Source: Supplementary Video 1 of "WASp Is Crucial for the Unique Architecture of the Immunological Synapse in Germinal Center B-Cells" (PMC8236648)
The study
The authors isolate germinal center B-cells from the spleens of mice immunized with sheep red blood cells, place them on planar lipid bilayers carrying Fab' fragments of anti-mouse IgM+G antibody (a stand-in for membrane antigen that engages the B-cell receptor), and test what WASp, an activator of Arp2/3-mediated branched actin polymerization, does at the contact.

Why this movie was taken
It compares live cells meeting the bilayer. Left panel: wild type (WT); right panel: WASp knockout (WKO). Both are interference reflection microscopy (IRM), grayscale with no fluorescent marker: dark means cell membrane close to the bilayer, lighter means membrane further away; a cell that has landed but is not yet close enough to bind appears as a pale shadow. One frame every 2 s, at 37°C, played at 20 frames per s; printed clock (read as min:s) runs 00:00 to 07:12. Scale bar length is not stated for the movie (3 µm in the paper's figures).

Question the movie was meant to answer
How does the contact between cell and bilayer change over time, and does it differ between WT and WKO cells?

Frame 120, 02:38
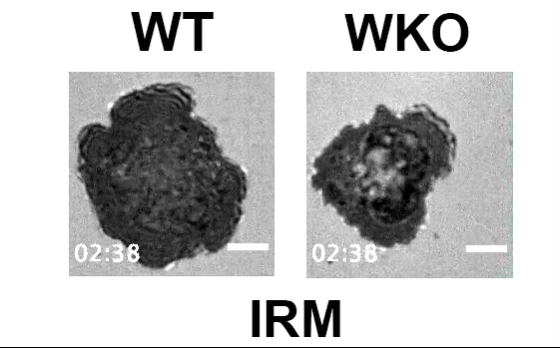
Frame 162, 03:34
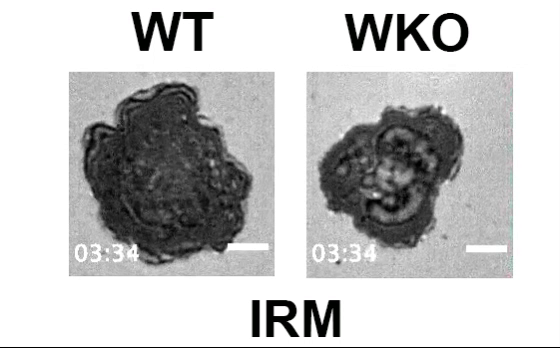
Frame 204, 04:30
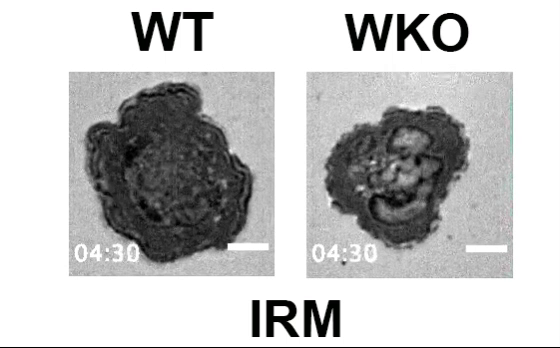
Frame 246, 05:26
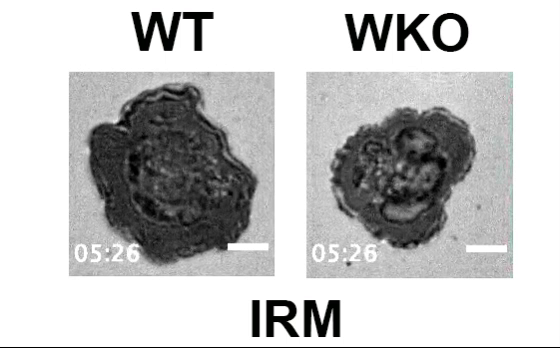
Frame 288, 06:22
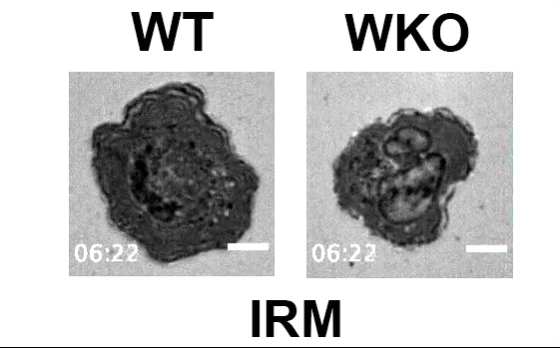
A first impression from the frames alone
Without WASp, close contact fails beneath the cell body while the outer skirt stays flat. Seen: from about 02:02 the WKO contact splits into a smooth, evenly dark skirt and an interior of pale lifted pockets that keep rearranging to the end. The WT interior stays mostly flat. The WKO footprint barely changes while the interior lifts and partly resettles, so this is not whole-cell detachment. Established: WASp activates Arp2/3, and N-WASp or formins can also build actin. Inference: WASp may matter most for actin that presses the central membrane down, while other nucleators sustain the edge. Receptors in the lifted areas would be denied antigen even though the cell has spread.

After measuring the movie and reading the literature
Immune cells lacking WASp lift their centre
In the one filmed germinal-centre B cell lacking the actin regulator WASp, the membrane under the cell body stands off the antigen surface over a patch low in actin signal while a flat skirt holds on around it, and the centre later partly settles although its actin signal keeps falling.

What cannot be tested here comes first. The movie holds one WASp-null and one wild-type cell, the other two movies appear to show the same pair, and there is no add-back, inhibitor or membrane marker. Nothing below establishes that WASp loss causes the lifting.

What is seen is clear. With each IRM panel scaled to its own skirt and background, 0.22-0.38 of the WASp-null cell's inner contact is pale, greatest at 240-280 s and least at the end. Its outer zone is at 0.03-0.09 after two minutes, and the wild-type interior at 0.04-0.09. Other thresholds and zone cuts keep the order, though narrowly at the lowest threshold. The footprint does not shrink. Lift starts near one minute, during spreading; what appears near two minutes is the smooth skirt. The wild-type centre also changes, growing dark patches late.

The same cell's Lifeact movie has a central hole beneath the early lift: lifted over flat actin is 0.68, or 0.65-0.71 under any small misalignment, against 1.08 in wild type. That fits central WASp-built actin holding membrane down, but raised membrane also looks dim in TIRF.

Three results go against the simple form. As the centre resettles, actin in its flat pixels falls from 109 to 82 while the rim goes from 129 to 136. In wild type, central actin halves without lifting. And wild-type darker spots are barely richer in actin. Closeness therefore does not just follow central actin amount. Antigen denial is not supported, in a striped channel.

The paper holds most of this. Figures 2C and 4C print what appears to be the same pair; Figure 5 attributes missing central foci to WASp loss across 20-30 cells; Figure 6F shows a second WASp-null cell with a pocket. It does not plot lifted area. It contradicts a spared edge, reporting less stable edge actin and an uneven adherent band. Compensation by N-WASp is already discussed, and a WASp-centre, WAVE2-edge division is known in T cells.

Printed live WASp-null cells with a pocket are 2 of 2, but fixed ones in Figure 2A are 0 of 3, so cell choice or fixation remains a serious rival. Judgement: real in this cell, central mechanism partly supported at about even odds, largely in the source paper. Left as new is a lift time course with resettling without central actin, in one cell.

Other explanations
1. Cell-to-cell variation or cell choice (about 30%). For: one cell per genotype; 0 of 3 fixed WKO cells in Figure 2A look like it and the Figure 5A WKO cell looks flatter; footprint ratio 0.67 here against roughly 58/72 in live means read from Figure 2D. Against: the second live WKO cell printed, Figure 6F, also has a pocket. Fixation could also flatten cells; untested.
2. Nucleus, organelles or trapped fluid bowing the membrane, with actin signal loss secondary (about 12%). For: smooth-edged reshaping pockets; resettling without central actin. Against: none decisive; no nuclear or membrane marker.
3. Dark-zone or less engaged cell (about 5%). For: Figure S3 shows a dark-zone cell with a bright, lifted contact. Against: lift there reaches the edge; Methods say CXCR4-low cells were used.
4. IRM fringe or display artefact as the whole story (about 3%). Against: each panel self-normalised and an actin hole lies in the same place. But IRM is not safe as absolute height: membrane bordering pockets is darker than the skirt (down to about -0.18), as a fringe minimum could give, so dark WT patches may be closer or slightly raised.

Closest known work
Nearest: PMC8236648 (opened, source). Same cells and the same central actin-membrane account; it does not measure lifted area and finds the edge also destabilised. Left as new: only the lifted-area time course and resettling without central actin, in one cell.
PMC4355629 (opened, passages): WASP-null T cells lose synaptic actin foci with total actin spared; WAVE2 assigned to lamellipodia. Same centre/edge division, T cells, no membrane-height measure in the passages read.
PMC3818172 (opened, passages): WASP-knockout naive B cells on similar bilayers spread less and form a smaller central BCR cluster; loss of N-WASP too is worse. Central lift not seen in passages read.
PMC10715734 (opened, passages): N-WASP, not WASP, is needed for contraction of naive B cells; inner actin foci surround an actin-poor centre.
PMC10705906 (opened, passages): WAVE2 and Arp2/3 in the peripheral actin ring of spreading B cells.
PMC6917489 (opened, passages): Arp2/3 foci plus formin fibres in B-cell synapses; the centre is clear of actin in naive cells on stiff substrates.
PMC7049817 (opened, passages): WASP foci sustain T-cell synapse tension and symmetry.
PMC6978525 (abstract only): WASP family and BCR mobility.

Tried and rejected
Detachment: rejected, footprint stable. Footprint size alone: disfavoured at matched size, age unmatched. Display scaling and threshold choice: ordering kept, weakest at 0.1. Misregistration of actin: WKO overlap with IRM is only 0.82-0.84 (WT 0.91-0.96), but shifts up to 3 px leave lifted/flat below 0.91 in every WKO window. Uniform bleaching as the reason for falling central actin: disfavoured, rim does not fall. Antigen starvation under lifted areas: not supported, poor channel. WT dark patches as actin-rich pods: dark/flat actin 0.89-1.17, no clear enrichment. Not possible here: many cells per genotype, add-back, inhibitors, membrane marker.

